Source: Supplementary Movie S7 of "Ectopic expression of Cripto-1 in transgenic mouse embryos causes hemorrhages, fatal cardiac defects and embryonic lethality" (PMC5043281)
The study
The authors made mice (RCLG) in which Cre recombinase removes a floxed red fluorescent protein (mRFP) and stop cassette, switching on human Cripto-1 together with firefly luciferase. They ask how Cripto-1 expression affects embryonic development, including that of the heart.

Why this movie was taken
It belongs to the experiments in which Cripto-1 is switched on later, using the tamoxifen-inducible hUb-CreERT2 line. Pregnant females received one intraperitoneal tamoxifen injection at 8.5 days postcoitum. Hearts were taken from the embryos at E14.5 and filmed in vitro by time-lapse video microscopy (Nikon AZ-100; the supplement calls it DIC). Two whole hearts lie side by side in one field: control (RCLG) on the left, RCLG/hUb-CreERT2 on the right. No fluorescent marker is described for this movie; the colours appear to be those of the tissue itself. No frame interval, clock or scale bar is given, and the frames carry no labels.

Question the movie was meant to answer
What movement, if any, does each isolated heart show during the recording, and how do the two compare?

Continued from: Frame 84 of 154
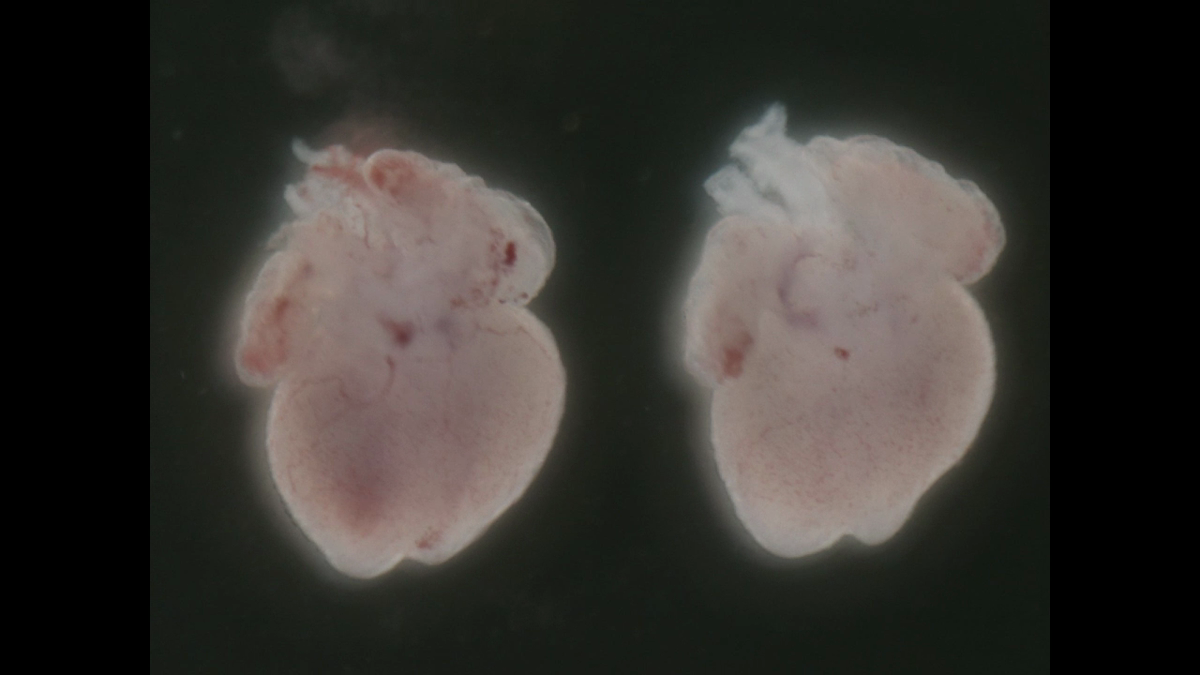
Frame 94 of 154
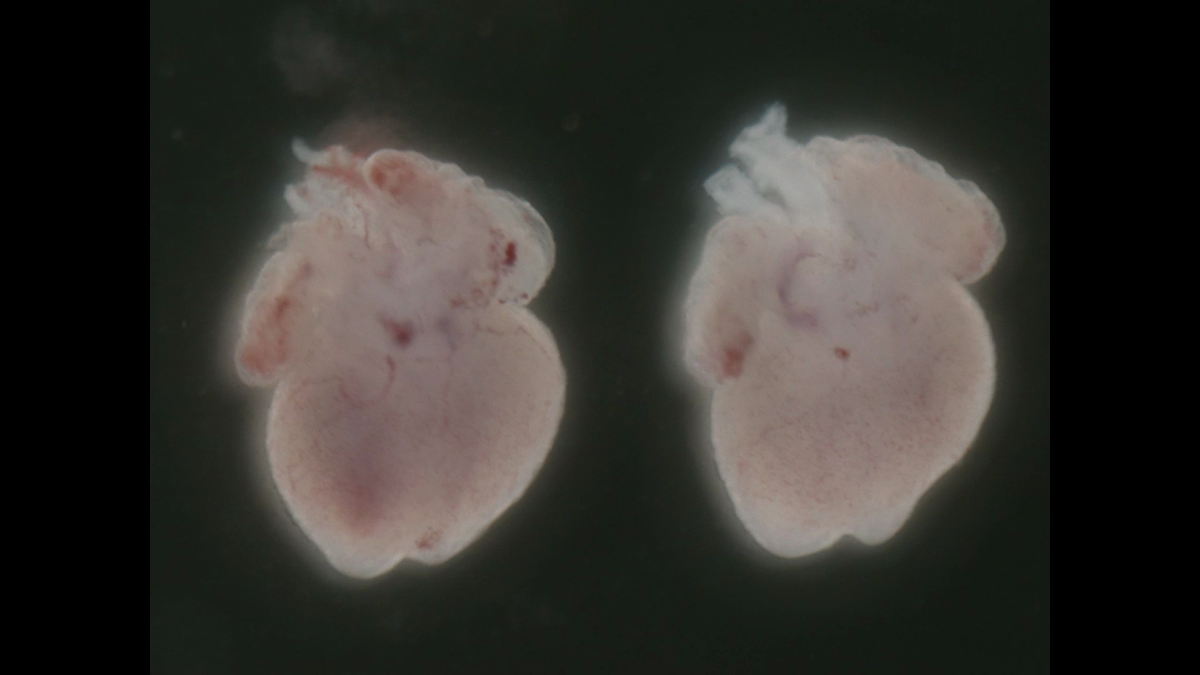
The control heart beats a ninth time, relaxes fully and is back in diastole. The beat begins soon after the last note: the surface vessels and appendage blood mark blur, the atrial base and central blood spot swing sideways together, and the apex shifts the opposite way. The heart is displaced in two successive frames, both softened because each catches moving tissue, first on the way in and then on the way out. Most of the recoil follows in one step and the organ holds still for the rest of the interval. The true peak probably fell between the two frames, so the slightly smaller swing seen here need not mean a weaker contraction.

If frames are evenly spaced, this beat follows the eighth after the same delay of about 9 frames as the eighth followed the seventh. Pacemaker firing and conduction are therefore fairly steady over these cycles.

The Cripto-1 heart stays still and in focus. Each further control cycle makes a chance pause less likely, but cannot separate absent excitation from failed contraction or injury.

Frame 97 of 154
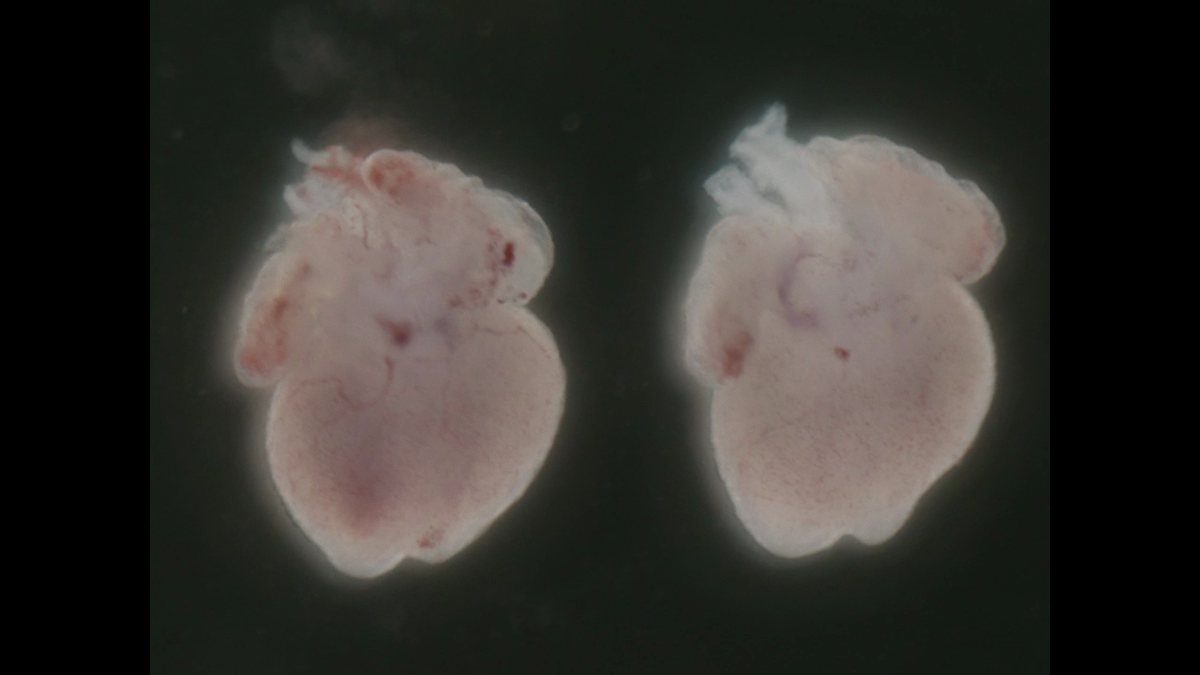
The control heart beats a tenth time and has nearly finished relaxing. Within the first frame step its surface vessels blur and its atrial base and central blood spot swing sideways. The base is still displaced in the next frame, then most of the recoil follows in a single step. This two-frame course closely repeats the ninth beat, so the contraction has a reproducible time course.

As the ventricles contract, the apical blood spot is drawn toward the base and the notch softens, while the rounded main ventricular tip mostly swings sideways and rises much less. Turning of the whole ventricular mass by about 3 degrees accounts for much of that difference. The notched side still seems to shorten slightly more than the main tip, so mildly uneven shortening is possible.

If frames are evenly spaced, the delay equals that of the last two beats, strengthening the case for fairly regular pacemaker firing and reliable conduction.

The Cripto-1 heart again shows no contraction in its atria or ventricles.

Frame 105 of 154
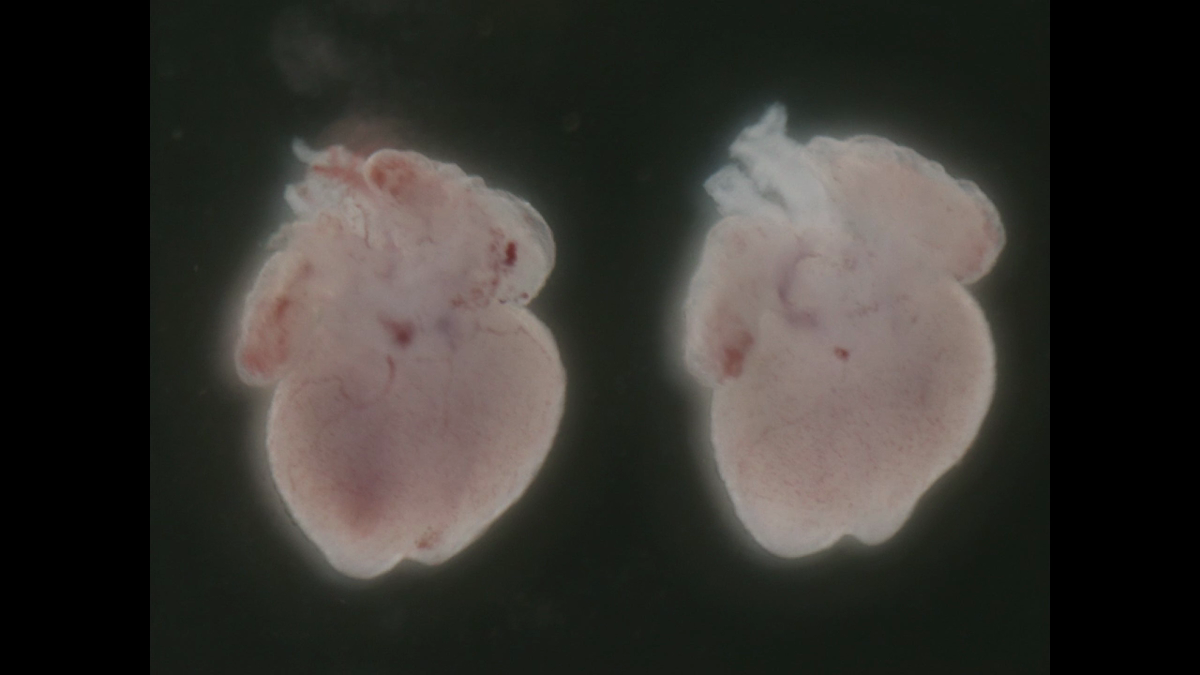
The control heart finishes relaxing from its tenth beat and then rests in diastole. Its blood-marked appendage and central blood spot creep the last small distance outward, mostly in the first step, and then hold their position to the end of the interval. The fine ventricular vessels stay clear throughout the rest. Ten contractions have therefore left no visible residual shortening, consistent with myocytes that still relax fully between beats.

If frames are evenly spaced, the time since the tenth beat began already slightly exceeds the last three delays, yet no part of the atrial base or apex has started to move. The pacemaker cells are probably still drifting toward threshold, so the rhythm is only approximately regular.

The Cripto-1 heart remains still in its atria, ventricles and apex, with no sign of excitation reaching contractile muscle.

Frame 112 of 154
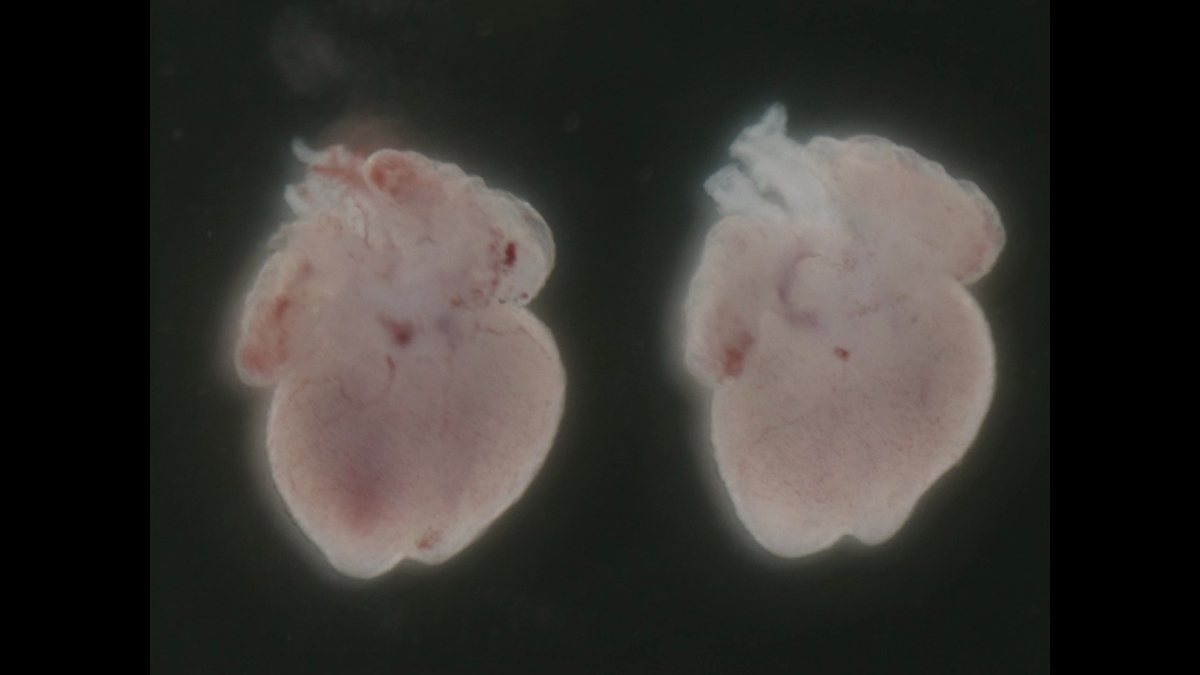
The control heart beats an eleventh time straight after the last note, then relaxes and rests. In the first frame step the blood-marked appendage and central blood spot swing sideways while the opposite appendage edges outward, the surface vessels blur and the apical notch softens. The tissue recoils by about a third in the next frame, then returns almost fully in the one after and rests with its vessels sharp.

The whole swing appears in one step, so atria and ventricles again move together at this frame rate, and no atrial shortening is clear. Slow conduction through the embryonic atrioventricular junction would normally put atrial contraction first, but such a delay would be hidden within a single frame.

If frames are evenly spaced, the delay was about 11 frames, a little longer than the last three and within the earlier range, so pacemaking is sustained but varies modestly.

The Cripto-1 heart shows no contraction. Eleven control beats without a response make a long-lasting absence of effective beating more likely than a chance pause, but do not reveal its cause.

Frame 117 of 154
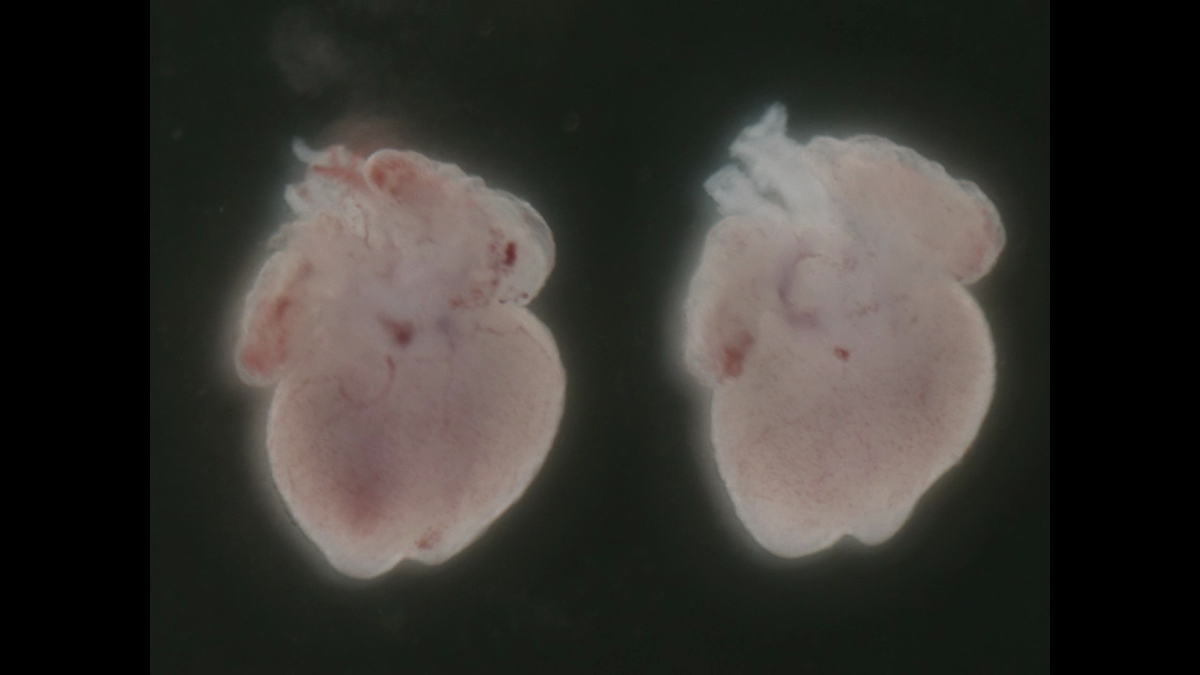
The control heart stays in diastole through nearly all of this interval. Its appendages, central blood spot and apex hold their positions, and the curved vessel on the upper ventricle is clear. The myocytes therefore still return to full rest after eleven beats, with no sign of residual shortening. In the last frame the vessels and appendage mark soften slightly and the atrial base edges inward by a barely detectable amount, while the neighbouring heart stays sharp. This is probably the first trace of a twelfth contraction, though so small a shift cannot be certain by itself.

If frames are evenly spaced, the pause is at the long end of recent delays. The nodal cells are probably taking slightly longer to drift to threshold, or the impulse a little longer to leave the node; one modestly longer pause does not establish slowing.

The Cripto-1 heart shows no movement, but with its neighbour mostly resting, this interval adds little to the comparison.

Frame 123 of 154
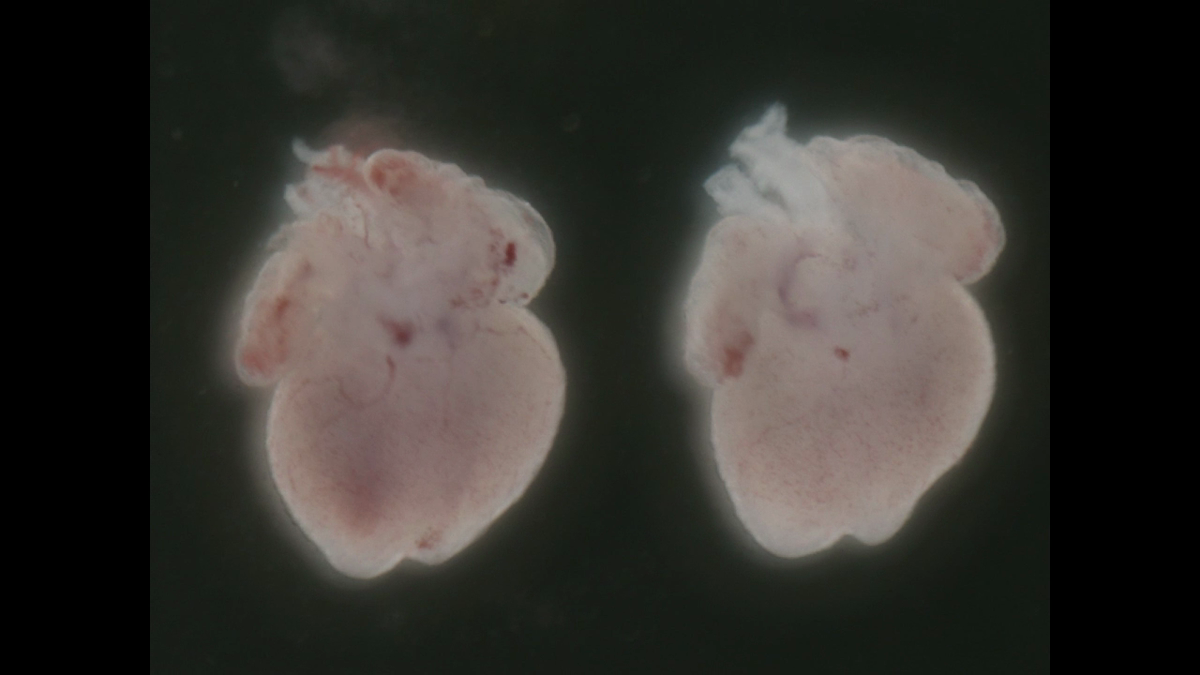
The control heart beats a twelfth time straight after the last note, then relaxes and rests in diastole. In one frame step its surface vessels blur, its atrial base and central blood spot swing sideways, and its apical blood spot moves the opposite way with the notch softened. About half of the swing is reversed in the next frame and nearly all by the one after.

If frames are evenly spaced, this delay was about 12 frames, longer than all but the one before the sixth beat, yet the motion is similar. Pacemaker firing, or exit of the impulse from the node, therefore probably varies more than the contraction it triggers. Base and apex again move in the same step, so atrial contraction remains unresolved.

The Cripto-1 heart stays still through this twelfth beat, with no local contraction of its appendages or ventricles.

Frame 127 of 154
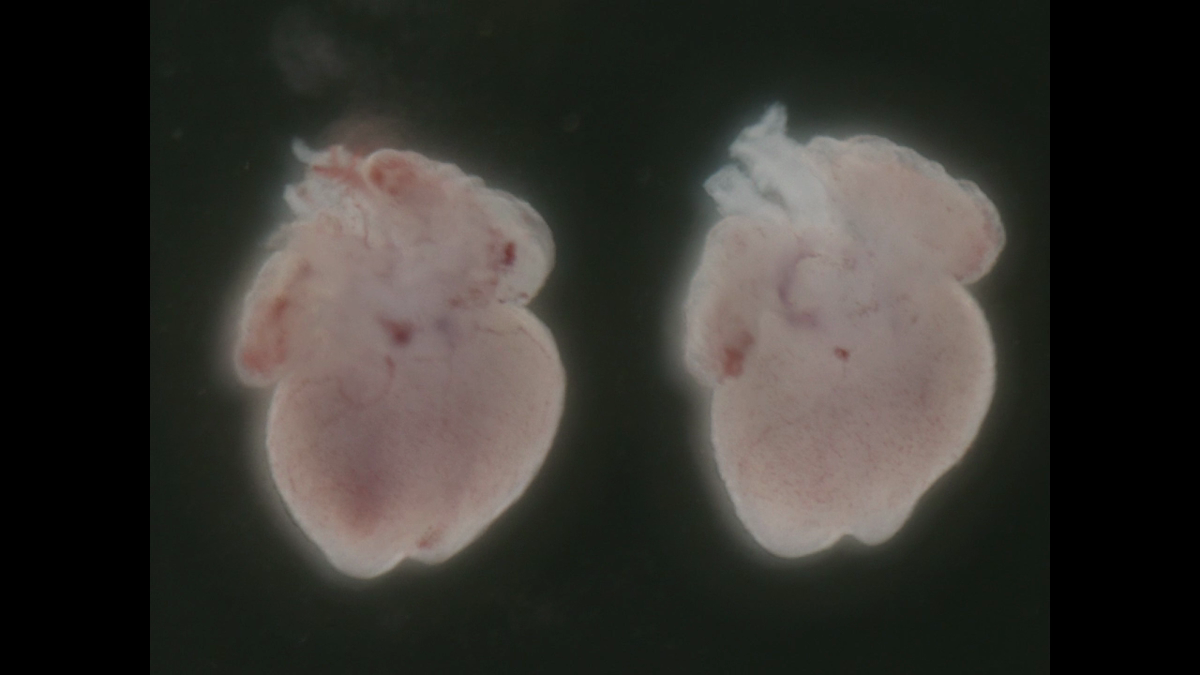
The control heart rests in diastole for most of this interval and then begins a thirteenth beat. Its appendages, central blood spot and vessels hold steady and clear until the last frame, when the curved ventricular vessel, the appendage blood mark and the apical blood spot soften together and the atrial base has moved about a sixth of its usual swing. Several earlier beats were caught in the same rising phase, blurred because the tissue was moving within the frame. Atrial and ventricular landmarks both move here, so this early phase gives no clear support for atria contracting first.

If frames are evenly spaced, the delay is back near 10 frames, so the longer wait before the twelfth beat was variation in pacemaker firing or exit of the impulse from the node, not progressive slowing.

The Cripto-1 heart stays still and sharp, so the blurring is not a refocus of the whole field.

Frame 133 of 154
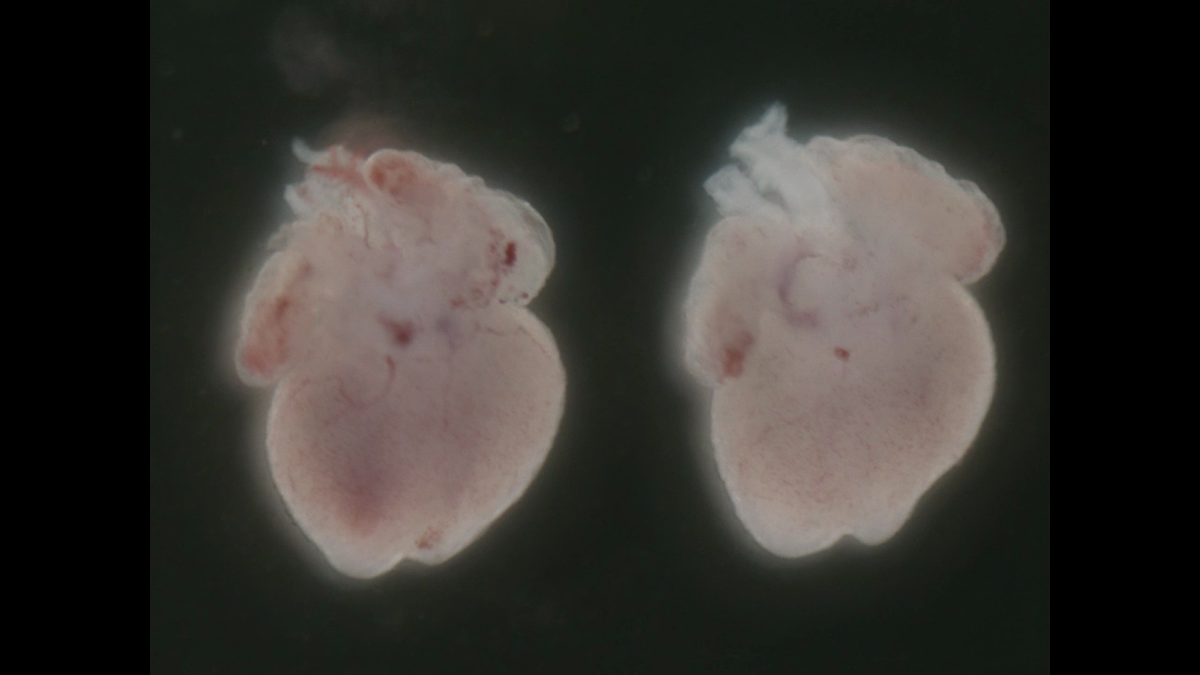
The control heart completes its thirteenth beat, confirming that the softened vessels in the last note were its onset. In the next frame the atrial base, blood-marked appendage and central blood spot swing sideways together, the opposite appendage moves outward and the apex swings the other way. The appendage blood mark is already sharper at this displaced point, as expected where the tissue slows before reversing. Most of the recoil takes one step; a small tail follows, and the heart then rests in diastole with its vessels clear.

The ventricles shorten by about 3% from base to apex at the peak and recover that length, which suggests that the myocytes are still clearing calcium well. If frames are evenly spaced, the delay of about 10 frames lies in the middle of the range seen so far.

The Cripto-1 heart shows no contraction during this thirteenth beat, still without revealing whether excitation or contractility is missing.

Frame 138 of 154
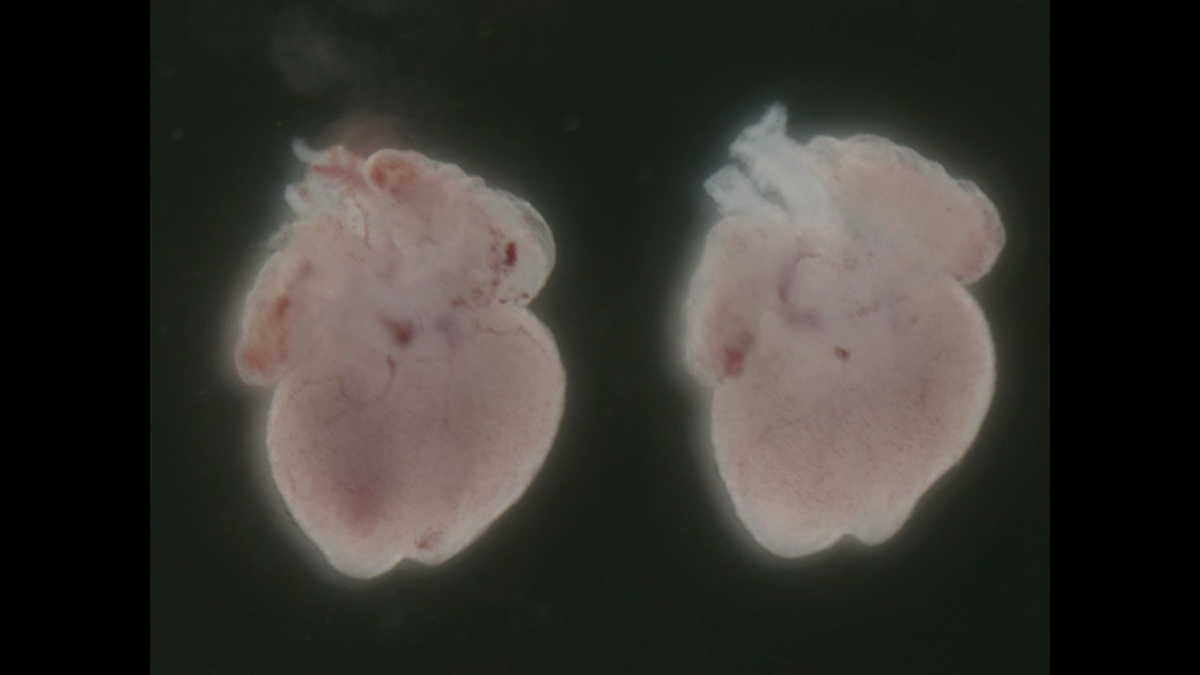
The control heart rests in diastole throughout this interval, and no fourteenth beat begins. Its appendages, central and apical blood spots and apical notch hold their positions. The curved vessel over the upper ventricle stays clear, without the softening seen at the onset of the thirteenth beat. The ventricular muscle is therefore mechanically quiet, while the pacemaker cells are probably drifting back toward threshold.

If frames are evenly spaced, the time since the thirteenth beat began is now about as long as most delays, and still shorter than the one before the twelfth. The next beat is due but not clearly late, so this rest shows neither slowing nor failed conduction. The return to the same resting shape after thirteen beats again argues against accumulating contracture.

The Cripto-1 heart shows no movement in its atria, ventricles or apex. With both hearts at rest, this interval does not extend the comparison.

